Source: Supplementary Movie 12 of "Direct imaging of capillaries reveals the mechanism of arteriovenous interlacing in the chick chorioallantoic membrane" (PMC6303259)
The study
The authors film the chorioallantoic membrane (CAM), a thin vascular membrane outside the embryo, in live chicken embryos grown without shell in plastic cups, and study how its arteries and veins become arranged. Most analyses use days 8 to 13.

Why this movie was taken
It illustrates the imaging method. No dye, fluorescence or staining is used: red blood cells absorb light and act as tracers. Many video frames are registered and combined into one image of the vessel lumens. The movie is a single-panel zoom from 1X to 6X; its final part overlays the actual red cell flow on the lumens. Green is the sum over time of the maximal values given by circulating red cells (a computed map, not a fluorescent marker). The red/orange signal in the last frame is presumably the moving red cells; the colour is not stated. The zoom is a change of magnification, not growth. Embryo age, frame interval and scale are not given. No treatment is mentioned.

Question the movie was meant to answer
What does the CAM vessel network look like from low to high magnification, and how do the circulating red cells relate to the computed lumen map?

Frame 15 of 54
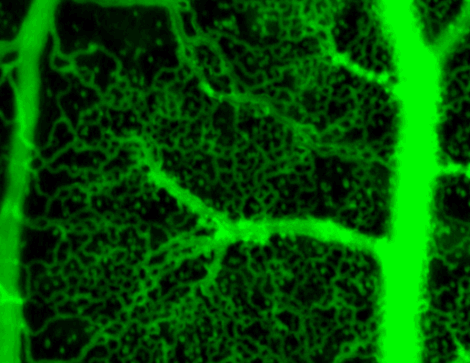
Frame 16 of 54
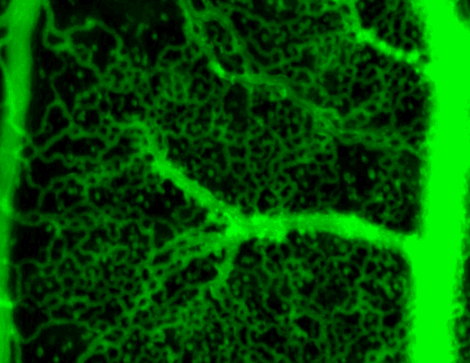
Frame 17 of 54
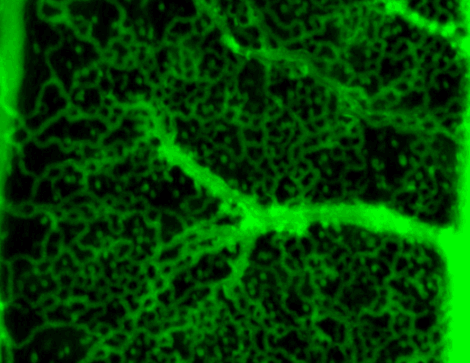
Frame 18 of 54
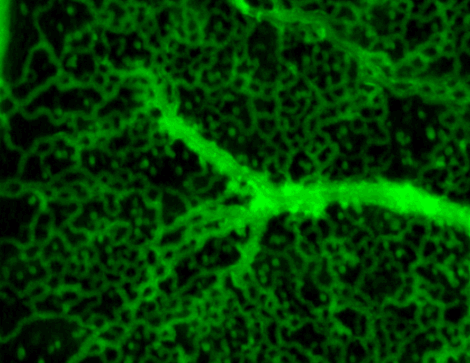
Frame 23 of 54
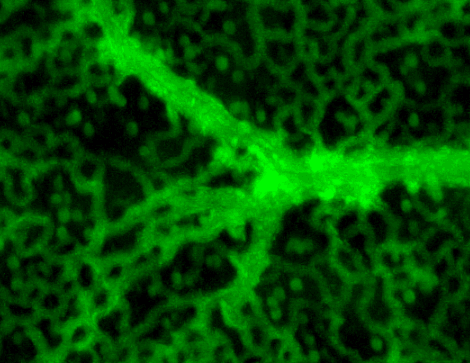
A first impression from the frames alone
Blunt side stubs on the twig face a strip with few capillaries. Seen: several stubs about one capillary wide end abruptly beside a sparse strip, and capillary loops resume beyond it, whereas strands merge freely with the twig at its fork. Inference: the stem may have lost side connections as it matured, leaving exchange mainly at the tip, or the stubs may be new sprouts. They may also turn steeply out of the plane, as the vertical chimneys described in this study's other movies do. A graded loss from stem to tip would record how an arteriole is made from capillaries.

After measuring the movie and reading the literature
Most blunt artery stubs are open branches
On one small artery in the chick membrane, three of four blunt side bumps lead into capillaries where red blood cells move, so they are not dead ends, while the fourth is covered by a body that does not move and could not be judged.

What could not be tested comes first: this movie has no depth and no developmental time, so it cannot show whether branches were lost, are sprouting or are tilting. The stem nearest the parent vessel is also outside the flow overlay.

The stubs and the sparse strip are real. Four projections stand on the stem's lower edge at every threshold tried. Out to about 60 pixels beside the proximal stem, 16-27% of pixels show flow, against 40-62% beside the more distal stem and 49% in the whole field. Beyond its first band the upper side is as sparse, so the strip is not one-sided.

The claim that the stubs end abruptly fails for three of four: they join perfused capillaries, one only through a thin strand that is lost at a threshold of 20. Red cells move outward from the stem robustly in two of four. In a third the signal is suggestive: it exceeds all but 3.7% of dark-tissue lines, but rests on one short event. The fourth is overlapped by a body that does not move, and no continuation was seen. Two other lines from the same edge have changing signal without direction, and a projection on the upper daughter has no visible continuation. So 'open outlet' holds for most stubs on this one twig, not for all.

In the three open stubs the signal is about twice as variable at the root as at the tip, which makes faint continuations easy to miss. Bright roots fit the paper's hot spots, where red cells stack along the line of sight in a rising branch; here that is inference. Movie 2 shows bright roots continuing as perfused capillaries, with a nearly empty strip near the base of one arteriole (by eye). Movie 4 is consistent by eye. Three other movies could not be scored.

The source paper already reports sawtooth collaterals, chimneys, the turning of one into the other, and larger loops beside arterioles (Figs 1-5). The nearest other paper opened, PMC8669669, describes capillary mesh becoming a vessel with few side branches while less perfused segments regress. Of the reader's three ideas, vertical turning fits best, loss is unproven though possible in part, and sprouting is unlikely for the stubs that carry flow. What is left as new is a flow trace on a single twig, which agrees with the published account.

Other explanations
1. Side connections lost by regression (the reader's first idea): about 0.12 as a contributor. Against: 3 of 4 stubs are open, 2 with robust outward flow. For: sparse proximal stem on both sides, stub 460 and the daughter projection without continuation, and published regression of less perfused CAM segments (PMC8669669). Untested over time.
2. New sprouts: about 0.03. Against: through-flow in 2 of 4. Not excluded for stub 460 or the daughter projection.
3. Steep vertical branches with no in-plane continuation (the reader's third idea): fits the bright roots and may explain the two unresolved projections; not sufficient for the 3 that continue in plane. This is why the interpretation is marked partly supported.
4. Stationary bodies: overlap 1 of 4 stubs (460). Their identity is unknown.
5. Drift, saturation or map artefact: drift <=0.2 px and no pixel above 250. Display contrast does make faint strands beyond bright roots look absent.

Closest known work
PMC6303259 (source, opened): same structures and same proximal-distal gradient, explained by tilting of collaterals. It does not trace flow through the stubs of this twig.
PMC8669669 (opened passages), coalescent angiogenesis in the CAM: capillary mesh becomes a vessel 'with few side branches', islands enlarge beside it, less perfused segments regress, the vessel sinks. It covers making a vessel from capillaries but, in the passages read, does not score blunt stubs.
PMC4138559 (opened passages): review of mouse yolk sac remodelling and pruning; different tissue.
PMC3795766, PMC4401649, PMC4401640 (not opened): pruning in other systems.
le Noble 2004: recalled only, not opened.
Left as new: only the flow trace through stubs of one twig, which agrees with the source.

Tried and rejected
Two first control points for capillaries sat on dark tissue. The bottleneck-path scan did not separate neighbouring stubs. Movie 2's first map included still frames and was redone. One script failed. Frame-shuffle p values were replaced by a dark-line null and drop-5-frames test, which weakened stub 340. A four-point lag test gave mixed pairs, including no clear lag between the first two points of stub 434 and for an upper-side strand. Direction in the wide stem and daughters was unresolved (lag 0). Literature searches found no paper on blind collaterals of CAM arterioles.

